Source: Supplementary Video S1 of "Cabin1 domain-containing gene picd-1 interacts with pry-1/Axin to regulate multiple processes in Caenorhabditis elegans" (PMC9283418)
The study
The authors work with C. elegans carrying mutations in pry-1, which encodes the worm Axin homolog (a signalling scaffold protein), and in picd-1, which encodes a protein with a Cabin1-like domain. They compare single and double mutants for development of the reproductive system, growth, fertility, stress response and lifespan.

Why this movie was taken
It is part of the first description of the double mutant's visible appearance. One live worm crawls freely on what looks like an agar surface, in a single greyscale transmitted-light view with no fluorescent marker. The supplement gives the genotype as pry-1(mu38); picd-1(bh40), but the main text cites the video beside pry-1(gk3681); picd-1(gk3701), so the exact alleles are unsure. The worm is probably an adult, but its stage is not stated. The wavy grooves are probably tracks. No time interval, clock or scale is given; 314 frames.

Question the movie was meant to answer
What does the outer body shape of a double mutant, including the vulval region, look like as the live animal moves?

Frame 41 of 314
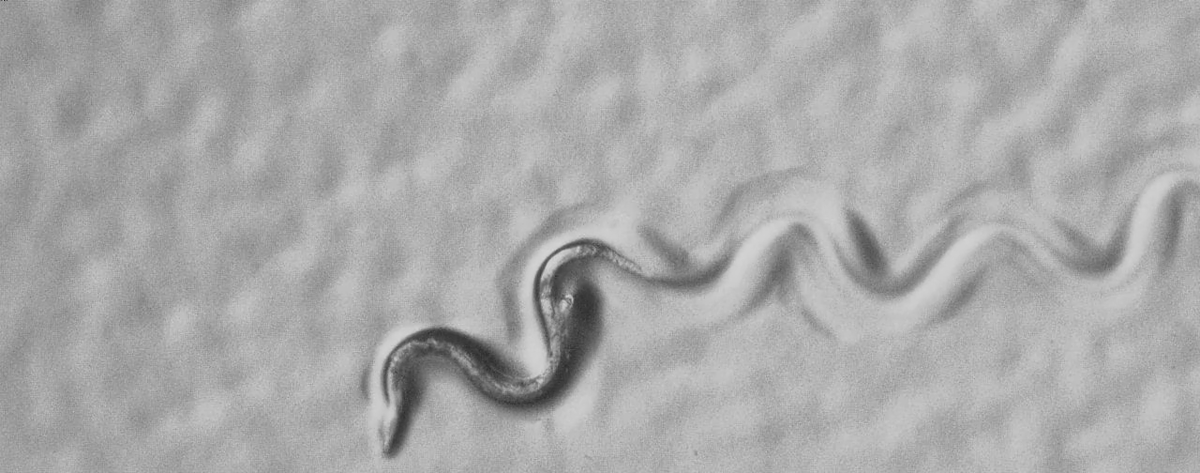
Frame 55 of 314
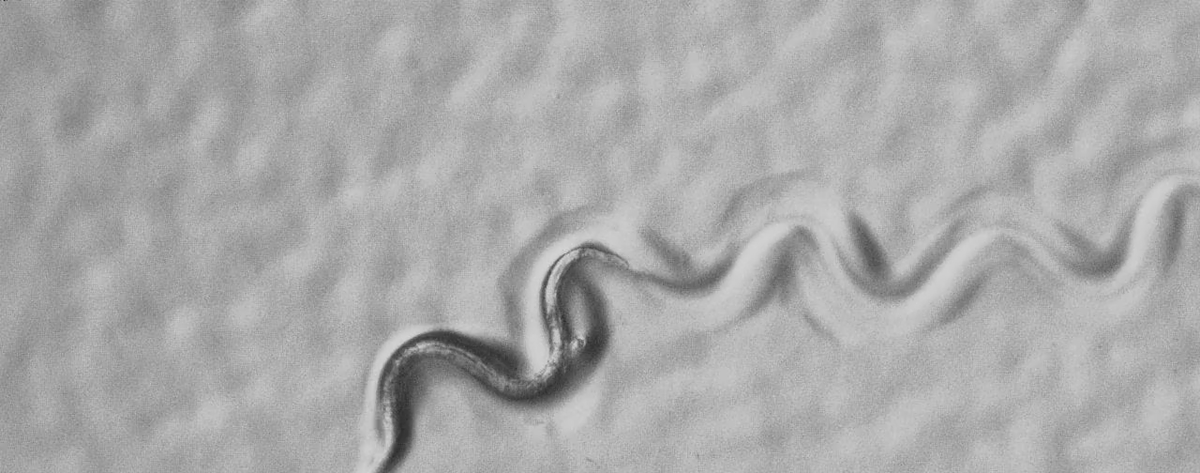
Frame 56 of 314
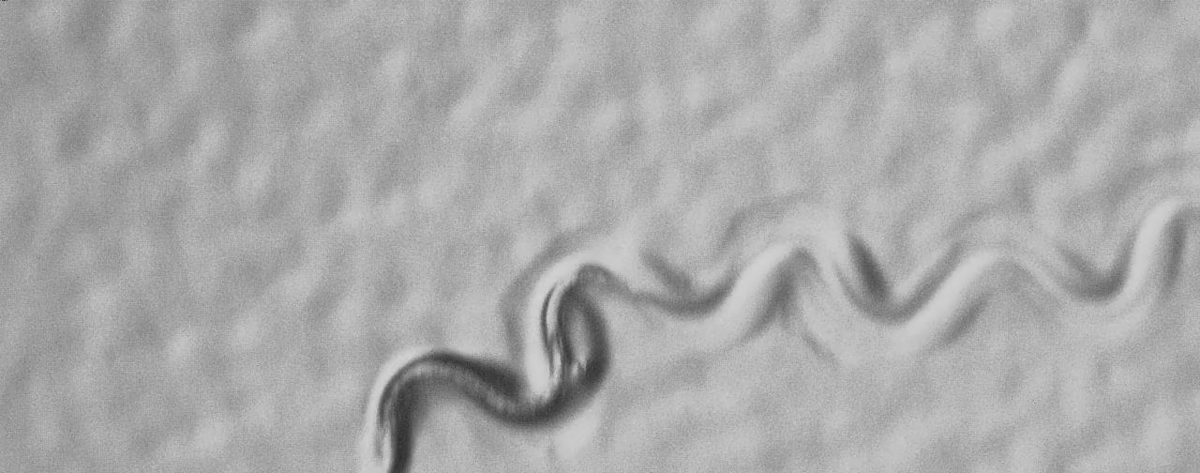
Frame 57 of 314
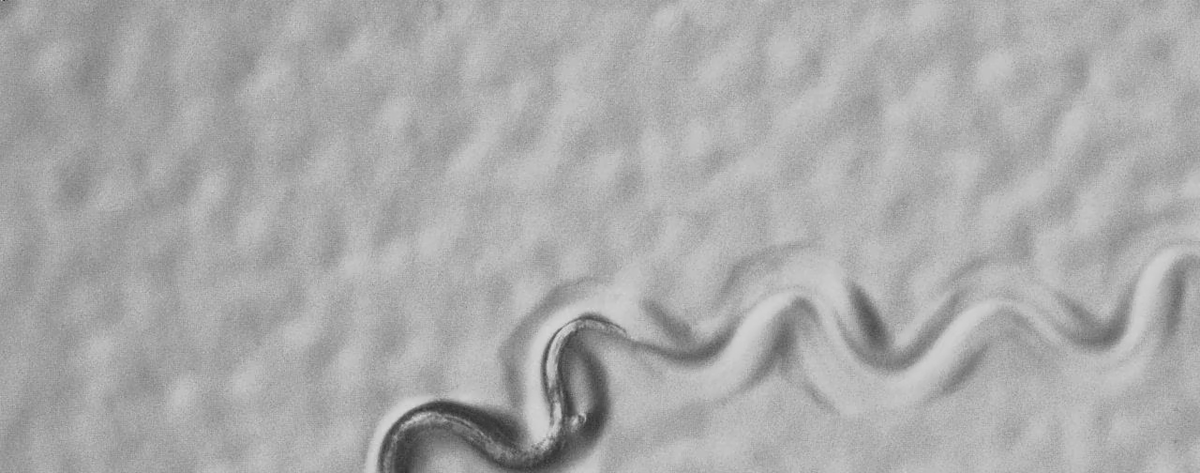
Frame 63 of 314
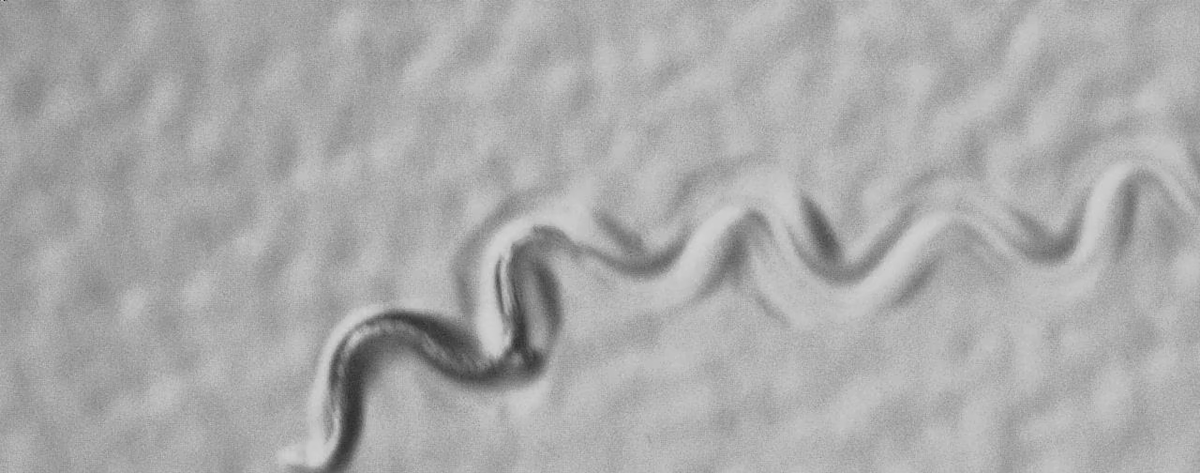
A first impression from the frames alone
One permanent, stalked outgrowth set unusually far back, with no other vulva identifiable at mid-body. Seen: a single projection travels with the trunk. It is present on the inside of the rear bend (27-45), on straight limbs (54-57, 144-161, 215-224, 305-314) and on outer crests (64-79, 170-197), and is never lastingly flattened. At 215-218 it has a rounded end on a narrower neck. A compression crease should open when the flank becomes the outer side of a bend. Known: the normal vulva lies near mid-body, and ectopic induction in pry-1(mu38) is mainly anterior (P3.p), less often at P8.p (PMC9210326). Inference: this is probably the main vulva everted and set back, perhaps by a short posterior body. A posterior pseudovulva is not excluded because no opening is resolved.

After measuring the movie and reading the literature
Mutant worm's single bulge sits behind mid-body
One crawling double-mutant worm carries a lasting knob on its presumed belly side about 63% of the way from nose to tail, most likely the protruding vulva the paper already reports, and apparently further back than usual.

Two parts of the claim cannot be tested here. A flat vulva at mid-body would be invisible at this resolution, so 'no other vulva' stays open. And there is one worm and no matched control, so 'unusually far back' is only suggested.

What is seen is a real, permanent outgrowth. In 10 of 10 traced postures its tip stays 24-33 px from the body centreline while it travels with the trunk, on the outer crest of bends as well as inside them. A skin fold would open when its side is stretched; this does not. Frames 206-218 show a rounded end and a narrower neck, but shading hides the neck elsewhere and its width was not measured.

It lies behind mid-body, a little short of the two-thirds first reported. Tracing from nose to visible tail tip gave 0.64-0.69. Frame differences showed a faint tail reaching further, which brings the values to 0.608-0.677, mean 0.628, in the ten postures. A mid-body knob would need 117 px or more of unseen tail in a worm of about 530 px. For comparison there is one GFP adult in Fig 4A, where the patch I take to be the vulva is near 0.45.

The likeliest identity is the main vulva pushed outward. The video is titled 'Enhanced protruding vulva', 77-80% of double mutants have that defect, and Figs 1A and S2 agree. The same laboratory calls a single prominent bulge a protruding vulva. The main rival is a P8.p pseudovulva: P8.p is induced in 12.5-13% of doubles, and a flat main vulva ahead of it would be missed.

Why the knob is set back is untested. Missing oocytes in the posterior gonad arm of 46% of doubles could go with a short rear body, but this is inference. Against a general pry-1 shortening, one posterior bright spot lies at 0.69 in both N2 and pry-1(mu38), one animal each.

Video S2, the only other movie, shows another genotype without head or tail and cannot test position. The knob is already in the source paper. Only its body position, in one worm, was not found in the passages read or the searches made. Measuring nose-knob and knob-tail lengths in staged mutants and wild type, with DIC of the uterus, would settle it.

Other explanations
1. Posterior pseudovulva from P8.p (or separately everted P7.p progeny), true vulva flat at mid-body: about 15%. For: position; P8.p induced in 12.5-13% of doubles against 4.5-9.1% in pry-1 singles, P7.p not induced in 8-13% (Table 1). Against: Muv animals are 20-22% of doubles and one protrusion is seen here. Not excluded, because a flat vulva would be invisible.
2. Prolapse or rupture at the vulva forming the knob: about 7%. For: protrusions often burst. Against: knob height steady at 24-33 px; no shed material noticed.
3. For the position only (overlaps the others): a normally placed vulva made to look set back by projection, head foreshortening or unseen tail, about 25%. For: manual tracing, no control, and the fraction fell when the tail was followed further. Against: 10 of 10 postures at 0.608-0.677, and the motion edge bounds the tail.
4. Stuck egg, debris or compression crease: under 3%. Against: same trunk site in all bend phases.

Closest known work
Nearest: PMC9283418 (source, opened): same movie and the same knob, reported as enhanced Pvl. What is left as new is only a body-axis position (about 0.63) in one worm. PMC9210326 (opened in passages): pry-1(mu38) ectopic induction mainly P3.p, less P4.p and P8.p; defines Pvl and Muv; no body positions in those passages. PMC6956378 (opened in passages): caption describes a pry-1(mu38) animal with main vulva plus other protrusions, P7.p unfused, P11.p taking P12.pa fate; figure not viewed. PMC3737176 and PMC6233223 (not opened, abstracts only): abnormal or protruding vulva in hda-1 and exo-3 mutants. Searches for a posteriorly displaced vulva showed none for pry-1 or picd-1 in the titles and openings returned; this is not proof of absence.

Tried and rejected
Tracing only to the visible tail tip (0.64-0.69) overstated the set-back, because differencing shows more tail. Crease, track-ridge and repeated-frame explanations rejected. Fig 4C bright spots as vulva landmarks rejected: identity unknown. Body width behind the knob abandoned because oblique shading makes edges unreliable. A test for a flat mid-body vulva, or for a vulval opening on the knob, could not be run at this resolution.

